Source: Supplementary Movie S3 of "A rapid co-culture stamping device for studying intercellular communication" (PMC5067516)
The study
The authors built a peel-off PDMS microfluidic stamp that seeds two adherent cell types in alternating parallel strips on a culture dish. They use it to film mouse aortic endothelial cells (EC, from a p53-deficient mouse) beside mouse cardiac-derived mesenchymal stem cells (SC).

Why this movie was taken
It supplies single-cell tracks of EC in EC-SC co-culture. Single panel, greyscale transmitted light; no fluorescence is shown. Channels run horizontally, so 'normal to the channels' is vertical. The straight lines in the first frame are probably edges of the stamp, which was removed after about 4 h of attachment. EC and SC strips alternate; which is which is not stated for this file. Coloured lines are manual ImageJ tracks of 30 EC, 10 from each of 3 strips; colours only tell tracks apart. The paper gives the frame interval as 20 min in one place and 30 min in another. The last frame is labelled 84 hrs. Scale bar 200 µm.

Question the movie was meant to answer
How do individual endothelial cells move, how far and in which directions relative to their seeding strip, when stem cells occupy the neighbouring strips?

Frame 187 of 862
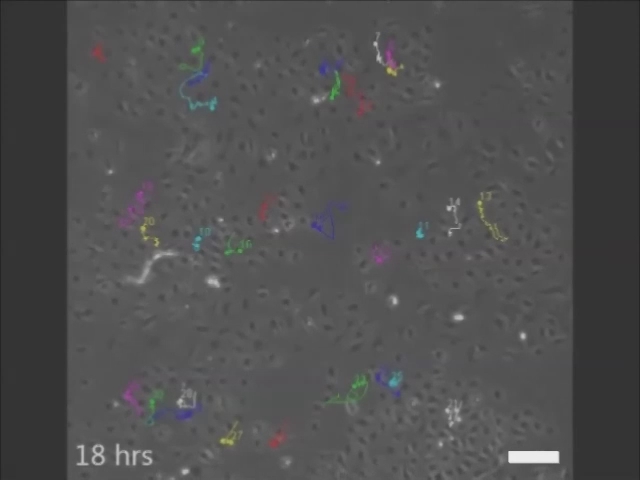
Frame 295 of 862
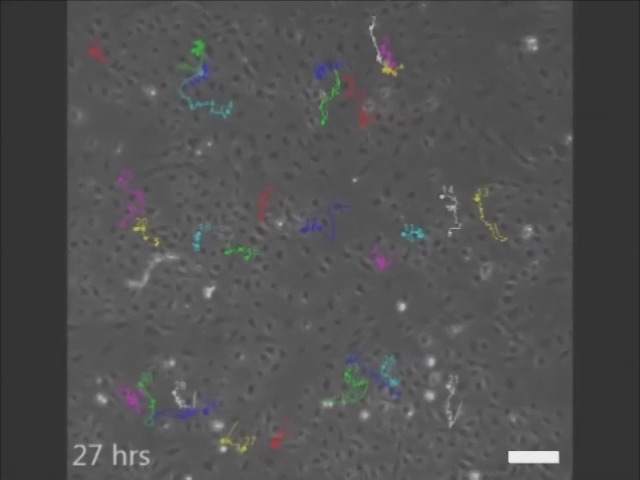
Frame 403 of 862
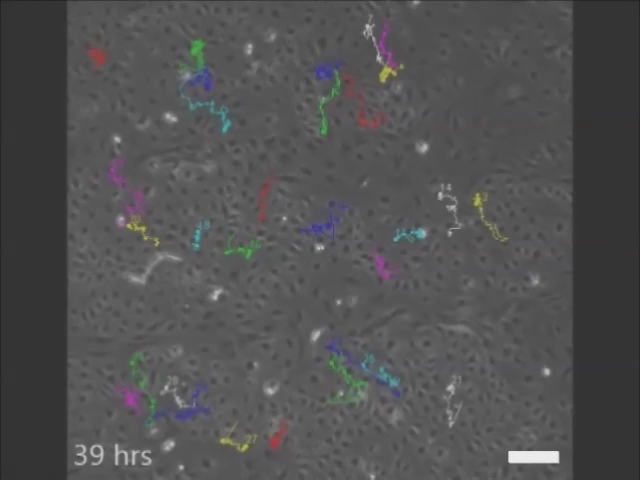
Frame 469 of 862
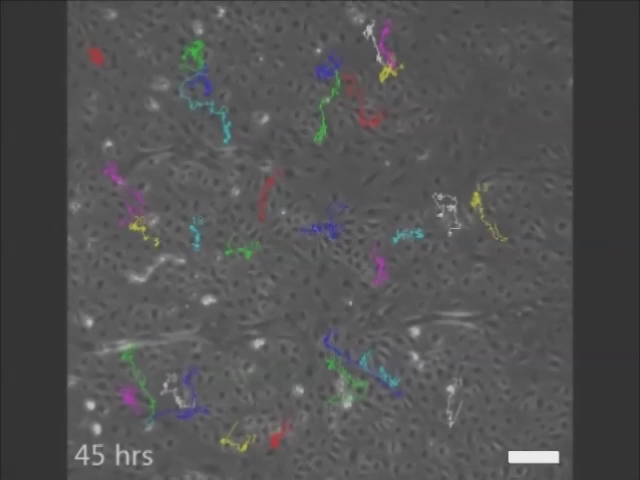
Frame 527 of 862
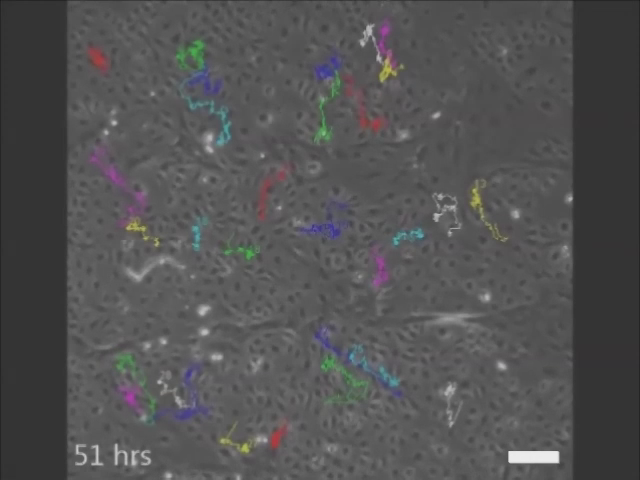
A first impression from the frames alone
A persistent bright body drifts steadily into stem-cell ground while most tracked cells nearly stall. Seen: a compact bright body, probably dead or debris, appears in nearly every sample from frame 123. It shifts slowly across the channels, away from the middle endothelial strip, with little sideways movement. By eye it moves about 150 µm by frame 583, and perhaps 190 µm by the end if it is the same body throughout. It crosses into the original stem-cell footprint around frames 492-541. Much of this drift falls after about 39 h, when most nearby tracks add little. Inference: if the body is stuck to the layer, it acts as a passive tracer of slow tissue flow, which the 30 chosen tracks could miss. The notes treat persistent bodies only as dead cells. The drift points toward the border where the third-strip sheet also advances, so the stem-cell strip could be compressed from both sides.

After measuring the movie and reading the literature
Dead clump tumbles into a squeezed stem-cell strip
One clump of apparently dead cells does end up about 0.2 mm away on a stem-cell strip, but it tumbles over the living layer instead of riding stuck to it; measured directly, the layer closes in on most stem-cell strips from both sides, which the paper already reports.

What cannot be tested comes first: there are no cell-bound beads, no height view, no death stain and no single-culture movie. So whether the bright clump is dead, how it is held and what moves it remain inference. It is also one clump.

The first reader saw a bright clump move slowly from the middle endothelial strip into stem-cell ground, and suggested it rides the tissue like a bead, revealing a flow that squeezes the stem cells.

The journey is real for this 1 of 1 clump. Close viewing shows one lineage throughout, though it joins another bright body around frames 577-647. It moves about 200 µm across the channels between frames 123 and 861. A small spot nearby stays put, so the stage did not drift. But the motion is not steady: the path is seven times the net displacement. Nor do the tracked cells appear to stall.

It is not a stuck tracer. The layer beside it moves the same way in total, about 140 against 180 µm, but step correlations are about 0.1, and in frames 400-583 the clump covers 124 µm and the layer 36. It also turns far faster than the layer. The best reading is a loosely held clump jostled over cells that drift the same way. Against this, other bodies show no clear drift toward stem-cell strips here, 11 of 24, and only a small one in Movie S1, 45 of 75. Chance direction therefore remains possible.

The larger inference, squeezing from both sides, holds without the clump, though not everywhere. Inflow is about 120 µm at 2 of 2 stem-cell strips in this movie and vanishes when the bands are shifted half a pitch. Movie S1, the same dish, shows it clearly at 3 of 4. Movie S2, another device, is positive at 3 of 3, but in 12 of 15 blocks, off-centre at the middle strip, and with outflow at only 1 of 2 endothelial strips. Whether endothelial pressure or stem-cell contraction drives it is untested.

The paper already says this: endothelial cells push stem cells back toward the strip axis, and Fig 6D plots the reversal. Figs 4, 5, S1 and S2 add no flow map. The nearest outside work opened, on colliding monolayers, maps similar flows. What is left as new is one tumbling clump.

A loose end weakened on checking: bright bodies gather on 2 of 2 stem-cell strips here, but on only 2 of 4 in Movie S1, the same two, and stem cells were still doubling then.

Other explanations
1. Tumbling with chance direction: supported by 11 of 24 bodies toward SC in this movie and near-zero step correlation; against it, the net drift agrees with net layer flow, but n=1. About 0.2.

2. Passive tracer stuck to the layer: right direction and order of size; wrong timing, speed and rotation. About 0.06.

3. Different bodies replacing each other: close viewing shows continuity, but fusion at 577-647 means late motion is not the original body alone. About 0.03.

4. Stage or registration drift: excluded by the fixed spot and opposite layer flows on the two sides of a strip. Below 0.01.

For the compression: EC growth pressure (the paper's account) or active SC contraction into bundles. Velocimetry cannot separate them; untested.

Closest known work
PMC5067516 (source, opened): same dish, same compression, from SC tracking. Left over: a tissue-flow map and the tumbling of one clump.

PMC9276766 (opened, passages): colliding monolayers; wider or denser tissues displace others for 15-20 h, mapped by velocimetry. Same kind of flow; mainly genetically identical tissues, no EC/SC strips. It leaves little new in the flow itself.

PMC8443275 (opened, passages): faster-growing variant stem cells corral and compress wild-type cells, which die and are extruded; other cells, with a caspase reporter. Nearest to the loose end below.

PMC10820806 (not opened, abstract opening only): p53-null embryonic cells eliminate wild-type neighbours; a lead only, as these EC are p53-deficient.

No paper on dead bodies tumbling over a flowing monolayer was found in four searches of titles and abstracts.

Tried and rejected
First local-flow estimate discarded, body positions missing for many steps. First whole-field run gave no output, replaced. First survey of other bodies was contaminated by white tracks (48% of 29 toward SC, 3.1±1.5 px); repeated with them masked. My earlier by-eye claim that both S2 EC strips show outflow failed the formal test (1 of 2). My earlier hint of general bright-body gathering on SC strips failed at 2 of 4 strips in S1.

